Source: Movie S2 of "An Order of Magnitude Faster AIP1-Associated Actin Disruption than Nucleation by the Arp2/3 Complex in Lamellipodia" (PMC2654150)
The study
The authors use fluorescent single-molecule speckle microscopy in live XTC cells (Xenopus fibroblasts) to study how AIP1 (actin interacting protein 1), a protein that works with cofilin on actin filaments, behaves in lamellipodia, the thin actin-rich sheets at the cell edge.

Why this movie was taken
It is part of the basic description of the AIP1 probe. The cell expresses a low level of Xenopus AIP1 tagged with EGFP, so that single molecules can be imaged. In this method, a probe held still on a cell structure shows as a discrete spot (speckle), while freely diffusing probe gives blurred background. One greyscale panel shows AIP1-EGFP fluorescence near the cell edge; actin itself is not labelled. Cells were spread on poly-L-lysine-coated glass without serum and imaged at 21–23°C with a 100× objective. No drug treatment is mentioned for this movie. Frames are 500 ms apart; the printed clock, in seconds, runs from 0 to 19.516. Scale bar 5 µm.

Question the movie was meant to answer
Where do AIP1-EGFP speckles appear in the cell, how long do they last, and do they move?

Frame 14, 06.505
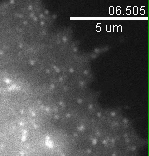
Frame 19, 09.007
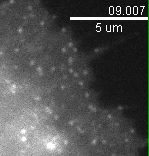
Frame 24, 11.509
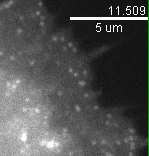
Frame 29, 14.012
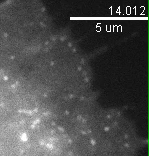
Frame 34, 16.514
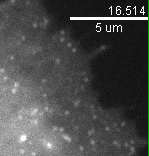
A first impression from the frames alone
One AIP1 cluster goes through an apparent cycle of about 14 s: elongated, split in two, compact and bright, then dispersed. Seen: an elongated bright object is present at 5.5 s and resolves into two round spots at 9.0-10.0 s. By 10.5 s the lower spot dominates, and a compact, very bright spot then holds its place to about 17 s, brightening while the surrounding haze dims. At 17.5-18.0 s it gains a lobe, by 18.5 s it breaks into several spots, at 19.0 s it is a dim streak, and at 19.5 s little is left. The notes described pieces of this but did not link them. Bleaching cannot explain the brightening, and single-molecule exchange does not predict an ordered build-up and breakup. Established: AIP1 works with cofilin in actin turnover, including at actin patches of endocytosis in yeast. Inference: this could be a transient actin structure (endocytic or macropinocytic patch, or a ventral actin focus) that collects AIP1 and is then disassembled by it. A deforming vesicle carrying the probe is the main alternative.

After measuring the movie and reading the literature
A brief AIP1 hot spot brightens, then scatters
At one of 20 spots examined in one cell, a stationary cluster of the actin-disassembly protein AIP1 grew about threefold over roughly ten seconds, held, then scattered; turnover of a small patch of actin is the likeliest cause, but actin was not imaged.

AIP1 helps cofilin take actin filaments apart. In this movie single AIP1-EGFP molecules appear as spots, and the paper measures that they leave lamellipodial actin at 1.1 per second. The first reader saw one bright object on the cell-body side go through a 14-s cycle.

What this needs and lacks comes first: an actin channel, an unsaturated recording and a second event. None is available, so cause cannot be tested.

The brightening is real, in 1 of 20 lamella sites of one cell. At a fixed place the signal goes from about 1,000-2,000 in the first ten frames to mostly 3,600-4,800 in frames 25-38, then halves in one frame. The cell dims to 0.75 meanwhile, so bleaching is not the cause, and sharpness changes smoothly.

The ordered cycle is only partly right. The 'elongated' object of frames 12-16 already has two maxima where the 'split' spots of frames 19-21 sit. Two neighbouring sites varying separately suffice. The main site was occupied in frames 2-6. The plateau is clipped. The signal spreads over three places in frames 37-38 before it drops.

Several measurements weaken the case. Ten of 20 sites fluctuate slowly, and one other has as large a single-frame step. Simulated molecules exchanging at 1.1 per second never match the event, but at 0.3 per second the best of 20 sites matches in 10-13% of runs. That slower rate fits the half-lives of about 2-3 s which the paper plots for persistent AIP1 speckles.

The likeliest biology is still a small actin cluster whose AIP1 binding sites build up and go. The paper reports AIP1 in F-actin clusters at the lamellipodium base and left dense AIP1 clusters out of its counts. In its EGFP-actin movie, 30% of 294 lamella puncta tracks last three or more 5-s frames, against 2.7% in a shuffled control. Yeast endocytic patches, which outlive their molecules in the same way, are a known parallel, and cofilin arrives late at mammalian clathrin sites. An endocytic site, chance exchange and a probe-loaded vesicle stay open.

That AIP1 drives the break-up is an idea, not a result. What is left as new is the time course of one focus; nine searches found no direct match. A two-colour, unsaturated recording of many foci, aligned on their disappearance, would settle it.

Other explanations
(1) Endocytic or macropinocytic actin patch, the first reader's idea (about 13%). For: size, fixed place, timescale; cofilin peaks after scission at mammalian clathrin sites. Against: no membrane marker, AIP1 not tested there, and the shape sequence is not specific.
(2) Chance: independently exchanging molecules at a constant number of sites (about 17%, raised after the selection test). For: explains 'elongated/split' and the end fragments; 10-13% of best-of-20 runs at 0.3/s. Against: 0 of 30 at 1.1/s.
(3) Vesicle or organelle carrying probe (about 10%). For: compact, bright, sudden change of shape. Against: brightens threefold in place; authors see organelle retention with mPlum, mRFP1, mCherry but not EGFP. A bright mPlum-AIP1 spot does persist after jasplakinolide (Fig. 3D).
(4) Focus, drift, bleaching, display (about 2%). Against: smooth sharpness, fixed position, other sites falling meanwhile. Clipping does distort the plateau.

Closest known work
Nearest: PMC2654150 (source, opened): same probe and cell type; AIP1 enriched in F-actin clusters. Left as new: only the time course of one such focus.
PMC6977972 (passages opened): fission-yeast endocytic patches last about 20 s, molecules stay 1-2 s. Same logic, different structure.
PMC3062526 (passages opened): cofilin and coronin peak after scission at mammalian clathrin sites; AIP1 not among its 34 proteins.
PMC5014199 (passages opened): yeast patches turn over in 10-20 s; aip1 loss modestly extends the actin phase.
PMC10638096 (passages opened): review of AIP1/cofilin disassembly. PMC8076898 (passages opened): Wdr1 in B cells; no such foci in passages seen. PMC4443854 (abstract only): in vitro order coronin, cofilin, AIP1. Nine searches of open literature found no paper following AIP1 through one focus in a vertebrate lamella.

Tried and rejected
Gaussian volumes of the plateau: unstable from clipping and merging (4,400-14,700), not used. Low plateau variation (CV 0.09) as evidence of a non-exchanging body: simulated exchange of 8-13 clipped molecules also gives it in 14-90% of runs. High autocorrelation as a distinctive mark: 10 of 20 sites reach 0.4. The abrupt last step as a sign of cooperative collapse: equalled elsewhere. 'Haze dims while spot brightens' as transfer: local background falls 183 to 158 over f12-36, about the cell-wide decline. Focus and repeated frames: rejected. My earlier single-site simulation (0-1% at 0.3/s) overstated the case because it ignored selection; best-of-20 replaces it.

